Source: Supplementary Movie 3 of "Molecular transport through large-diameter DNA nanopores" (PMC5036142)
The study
The authors build DNA origami channels and test how they interact with lipid membranes. The "T pore" is a flat double-layered DNA plate with a hollow 27 nm stem (nominal opening about 4 nm) and hydrophobic anchors. There are no cells here: the membranes belong to synthetic giant unilamellar vesicles (GUVs).

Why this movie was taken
It is part of the dye assays with the pores enclosed inside the vesicle ("inside-out" configuration) rather than added outside. Encapsulation was done before imaging. It is a confocal time series of one surface-immobilised GUV, in a single panel. Red is Atto 633, a small dye supplied in the outside solution, which does not cross an intact lipid bilayer. The vesicle was also loaded with a fluorescein-dextran conjugate, shown in a separate movie and not in this channel. The DNA pores are not said to be labelled here. The printed clock runs from 00:05 to 10:15, about 5 units per frame; it has no unit, but is most likely h:min (5 min per frame), since the paper describes monitoring for hours. Scale bar 10 µm.

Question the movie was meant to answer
Does the Atto 633 signal inside the vesicle change over time relative to the outside, and if so, when and how fast?

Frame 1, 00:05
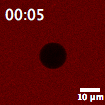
The system is one giant unilamellar vesicle, a single lipid bilayer enclosing a water-filled lumen, with DNA T pores loaded inside before imaging. Each pore's hydrophobic anchors should hold its plate against the inner leaflet so that the stem can push outward through the bilayer and open a channel about 4 nm wide. Atto 633 in the bath reports whether this happens: the charged, water-soluble dye crosses intact lipid extremely slowly but is small enough to diffuse through such a channel. For a vesicle this size, about 13 µm across, I estimate that one open pore would equilibrate the dye in roughly a couple of hours, and tens of pores within minutes, so the filling rate should reflect how many channels are conducting.

At this first time point the membrane is holding a steep dye gradient. The lumen is nearly empty of Atto 633 while the bath is evenly filled, and the change is abrupt at a smooth, round boundary, so there is no sign of rupture or a large leak. The faint signal inside could be detector background or out-of-focus bath. The pores themselves are not visible, so they may not have inserted, or a few may be open with too little time for dye to accumulate.

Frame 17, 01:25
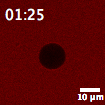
The vesicle is starting to take up Atto 633, slowly and without losing its integrity. The lumen has brightened slightly but progressively since 00:05, while the bath has stayed about constant, so this looks like real entry rather than a change in illumination. By eye, the interior is still only a small fraction of the way to the bath level. It brightens evenly, as expected if dye mixes across the lumen in seconds and passage through the membrane is the slow step.

The membrane keeps its smooth outline and nearly the same diameter, which argues against rupture or a large tear. My one-pore estimate of a couple of hours ignored drag from the channel wall, which could stretch it several-fold. This gentle rise would therefore fit one or very few conducting pores, but slow lipid leak is not excluded. A faint bright rim at the membrane may be dye adsorbing there, which could also add a little out-of-focus signal to the lumen.

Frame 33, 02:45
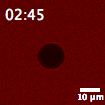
The vesicle goes on filling with Atto 633 slowly and steadily, and nothing suggests that a large set of pores has opened. The lumen rises from about 26% to 33% of the bath brightness over this interval, many times the flicker between neighbouring time points, and it does so without a sudden step while the bath holds steady. Allowing for the signal already inside at 00:05, the lumen has gone about a fifth of the way to the bath, so the bilayer still maintains most of the gradient after about two and a half hours, if the clock is in h:min.

An unhindered pore open from the start should have filled well over half the lumen by now, so my couple-of-hours estimate does not fit. What remains is one strongly hindered pore, or slow leak through the lipid, and this movie alone cannot separate them. Many T pores may be lying on the inner leaflet without their stems spanning it.

The membrane stays round and the same size. Its faint bright rim is slightly clearer, perhaps because dye adsorbs to lipid or to membrane-bound DNA, or simply because a thin layer of adsorbed dye is easier to see as the lumen behind it becomes less dark.

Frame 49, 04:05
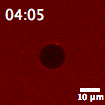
The vesicle keeps taking up Atto 633, and four hours in its bilayer still holds about two thirds of the original gradient. The lumen barely changes between 02:40 and 03:05, then climbs from about a third of the bath brightness to 44% by 04:05, while the bath brightens by only about 3%. The climb after the pause is a little faster than before, but it is a ramp and not the abrupt filling that a burst of many open pores would give. One hindered pore whose conductance varies, a second such pore, or lipid leak could all produce a ramp like this.

The membrane now carries a bright spot on its rim, and fainter spots appeared briefly elsewhere on the rim earlier in the interval. Dye passing down its gradient through a channel cannot become more concentrated than the bath, so the spot is not an entry site made visible. It is probably dye bound to a small lipid or DNA aggregate that slides along the fluid membrane or drifts through focus. The vesicle stays round and the same size, so the membrane remains intact around it.

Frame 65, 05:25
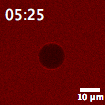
The vesicle is still admitting Atto 633 gradually, and more than five hours in the lumen has passed half the bath brightness. It rises evenly from about 44% to 53% of the bath, while the bath itself brightens by about 4%, so the gain is real entry and not just brighter illumination. With no jump along the way, there is no sign that many channels opened together. One or very few hindered pores or slow lipid leak still fit; comparing the filling rate with vesicles lacking pores would help separate them.

The bright spots on the membrane come and go: one on the far side at 04:20, two at once at 04:45, one at 05:00 and none by 05:25. More than one body is therefore probably sliding over the fluid bilayer or passing through focus. A faint speck in the bath at 05:00 hints that some may be dye aggregates from outside, an alternative to the lipid or DNA clumps I proposed. Filling does not visibly speed up when they appear. The companion recording of the enclosed dextran shows it still filling the lumen at 05:25 with none appearing in the bath, so the membrane remains closed to large molecules while the small dye enters.

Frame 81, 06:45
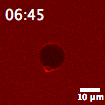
The vesicle now carries a small membrane compartment on its rim, while its lumen goes on filling with Atto 633. The compartment is absent through 06:40 and present at 06:45: a closed ring about 3 µm wide, overlapping the edge of the main lumen, with a brighter outer edge. In the companion dextran recording, the dextran that fills the lumen is missing where the ring lies, so the compartment does not share the main lumen. That makes a bud opening into the vesicle unlikely. A small vesicle that docked on the membrane and presses into it, and is seen as it comes into focus, is the simplest reading; a fold of bilayer enclosing outside solution is possible too. Small bodies of this kind exist free in the bath: a ring of similar size lies away from the vesicle at 06:10. The bright edge suggests stacked or crumpled lipid holding more dye, which makes lipid material a better explanation for the rim spots, including those at 05:35, 06:05 and 06:15, than dye aggregates.

The lumen rises from about 53% to 59% of the bath, the slowest interval so far, while the bath also brightens by about 5%. It shows no jump as the compartment appears, and the main diameter is nearly unchanged, so the new structure has not visibly opened a large leak. A hindered pore and lipid leak remain indistinguishable in this movie alone.

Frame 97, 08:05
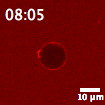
The vesicle keeps filling with Atto 633 while lipid-like bodies come and go around its surface. The small compartment is out of view at 06:50, appears on a different flank at 06:55, is back near its first place at 07:00, and is gone again by 07:05, leaving only small spots on the rim there and at 07:10. At 08:05 a bright, crumpled patch about 3 µm long protrudes from another part of the membrane. One mobile body could cross the fluid bilayer, or roll out of the confocal plane and back, within a single time step, so one or several bodies fit equally well. At 06:55, 07:00 and 08:05 the companion dextran recording shows a dent or pale patch in the lumen where the body sits. The bodies therefore exclude the vesicle's own contents, which favours docked vesicles or folds enclosing outside solution over buds of the main lumen.

The lumen rises evenly from about 59% to 66% of the bath, with no step as the bodies come and go, so they have not visibly opened a leak. The bath brightens by about 6% too. The rim is clearer around much of the vesicle, probably from adsorbed dye that stands out more as the lumen fills, with focus near the equator also contributing. Eight hours in, the bilayer still holds the dextran, and a hindered pore still cannot be told from lipid leak here.

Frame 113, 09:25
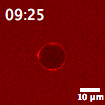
The vesicle fills a little faster now relative to the gradient that remains, and its small companions look like separate compartments. The main lumen rises from about 66% to 76% of the bath without a step, while the bath brightens by about 5%. A constant pathway should slow down as the gradient shrinks, so the total permeability has probably risen, perhaps because another pore began to conduct; growing out-of-focus light from the bright membrane could explain part of it.

Loops and rings appear on the rim in quick succession: at 08:20 and 08:25, elsewhere at 08:50, on the opposite side at 08:55 and 09:00, and back near the first place at 09:05 while a spot marks the other side. At least two bodies are therefore present at 09:05. Each loop coincides with a dent in the dextran-filled lumen in the companion recording, so it presses into the vesicle without sharing its contents. At 09:25 a pocket on the rim, enclosed by a thin inner line, excludes the dextran and is also clearly darker than the bath in Atto 633, so it is probably sealed from both. If lipid leak dominated, so small a compartment should equilibrate several-fold faster than the vesicle, yet it is no brighter than the main lumen. This hints weakly that the main membrane has its own pathway, though the pocket is tiny and may have closed or arrived recently. A bright clump in the bath at 08:30 shows that free material is also present. The vesicle stays round and intact.

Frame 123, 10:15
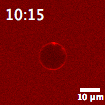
The vesicle ends the recording with its bilayer intact and its lumen at about 80% of the bath, so Atto 633 has entered for ten hours without quite equilibrating. Over this last interval the lumen still rises, from about 76% of the bath, in small increments with no jump. Counted from its starting level it has gone about three quarters of the way. With no burst of pore opening, the whole course fits a very small permeability: one or a few hindered pores, or slow lipid leak. Pore-free vesicles are still the needed comparison.

The membrane-associated bodies remain mobile. A loop lies beside the former pocket at 09:30, none is visible at 09:35, and at 09:40 a hooked strand and a second patch appear on the same side. A bright loop then lies elsewhere on the rim at 10:05 and 10:10, and only a compact spot remains at 10:15. A micron-sized body on a fluid bilayer could cross the vesicle within five minutes, so these cannot be tracked as one object. The hook looks open toward the main lumen, but the dextran that fills the lumen is dented around it in the companion recording, so its interior is not part of the lumen. That fits another view of a small separate compartment with part of its thin wall too faint to see.

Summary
One giant vesicle, a sealed lipid bilayer about 13 µm across, was loaded with DNA T pores and bathed in Atto 633. Intact lipid should largely hold the dye out, while each inserted stem would let it diffuse down its gradient, so filling rate reports total permeability. At 00:05 the lumen stood at about 15% of the bath brightness. It then brightened evenly and without a clear step, reaching about 33% at 02:45, 53% at 05:25, 66% at 08:05 and 80% at 10:15.

The bath was steady only early on; it brightened by about a quarter overall, mostly after 04:00, but the lumen gained far more, so the rise is real entry.

The outline stayed round and the diameter fell by no more than about 5%, arguing against rupture. The companion recording shows the enclosed dextran still filling the lumen at the end, with none building up outside. The membrane rim became easier to see, and small rim spots from about 03:20, brightest near 04:00, then from 06:45 rings, loops or patches, came and went along it.

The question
Yes: Atto 633 signal inside rises relative to outside. Entry is already measurable within the first half hour and continues for ten hours without a jump, a plateau or full equilibration. Counted from its starting level, the lumen ends about three quarters of the way to the bath. That gives an overall filling time constant of about 7 to 8 hours, if the clock is h:min and display brightness is roughly linear. The pace is not constant: about 12 hours over the first three hours, about 7 to 10 in the middle, and about 5 at the end. Brighter membrane light may inflate the late values.

The movie answers whether, when and how fast. It does not by itself identify the route, but two comparisons lean toward pores. Dextran stays in, so the pathway passes the small dye and not the large one, although lipid leak would do the same. In companion recordings with pores added outside (Movies 1 and 5), vesicles that had not yet opened gained dye about three times more slowly, once scaled for size, and then filled fully, within 5 to 10 minutes in Movie 1. Those are not pore-free controls, which are still needed. Many freely conducting pores do not fit here.

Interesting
1. The membrane gathers dye: late on, its rim is about 30% brighter than the bath. Whether it gathers progressively more is uncertain, because a thin bright layer is hidden beside a dark lumen. In Movie 1 the rim appears in the same five minutes as the lumen fills. Dye may bind lipid, DNA pores, or the inner leaflet once it enters. Compare pore-free vesicles, labelled pores and a more hydrophilic dye.

2. The membrane carries mobile bodies, such as the ring at 06:45, the loop at 09:05 and the pocket at 09:25. They exclude the enclosed dextran, so they are not buds of the main lumen; small docked vesicles are the likeliest identity, and folds enclosing outside solution are possible. Small free bodies pass through the bath, including a dye-excluding one at 00:20 and a ring at 06:10. Label lipid and DNA separately and take fast z-stacks.

3. The total permeability is about what I would expect from one, or later a few, hindered channels, so insertion from inside may be rare even if many pores bind. Poor insertion efficiency and clustering are known for cholesterol-modified DNA channels of another design [PMC8779190]. The late speeding up could mean further pores opening. This is a weak inference. Bleach the lumen late and measure refilling across many vesicles: pores should give discrete rate classes, lipid leak a continuous, size-scaled rate.

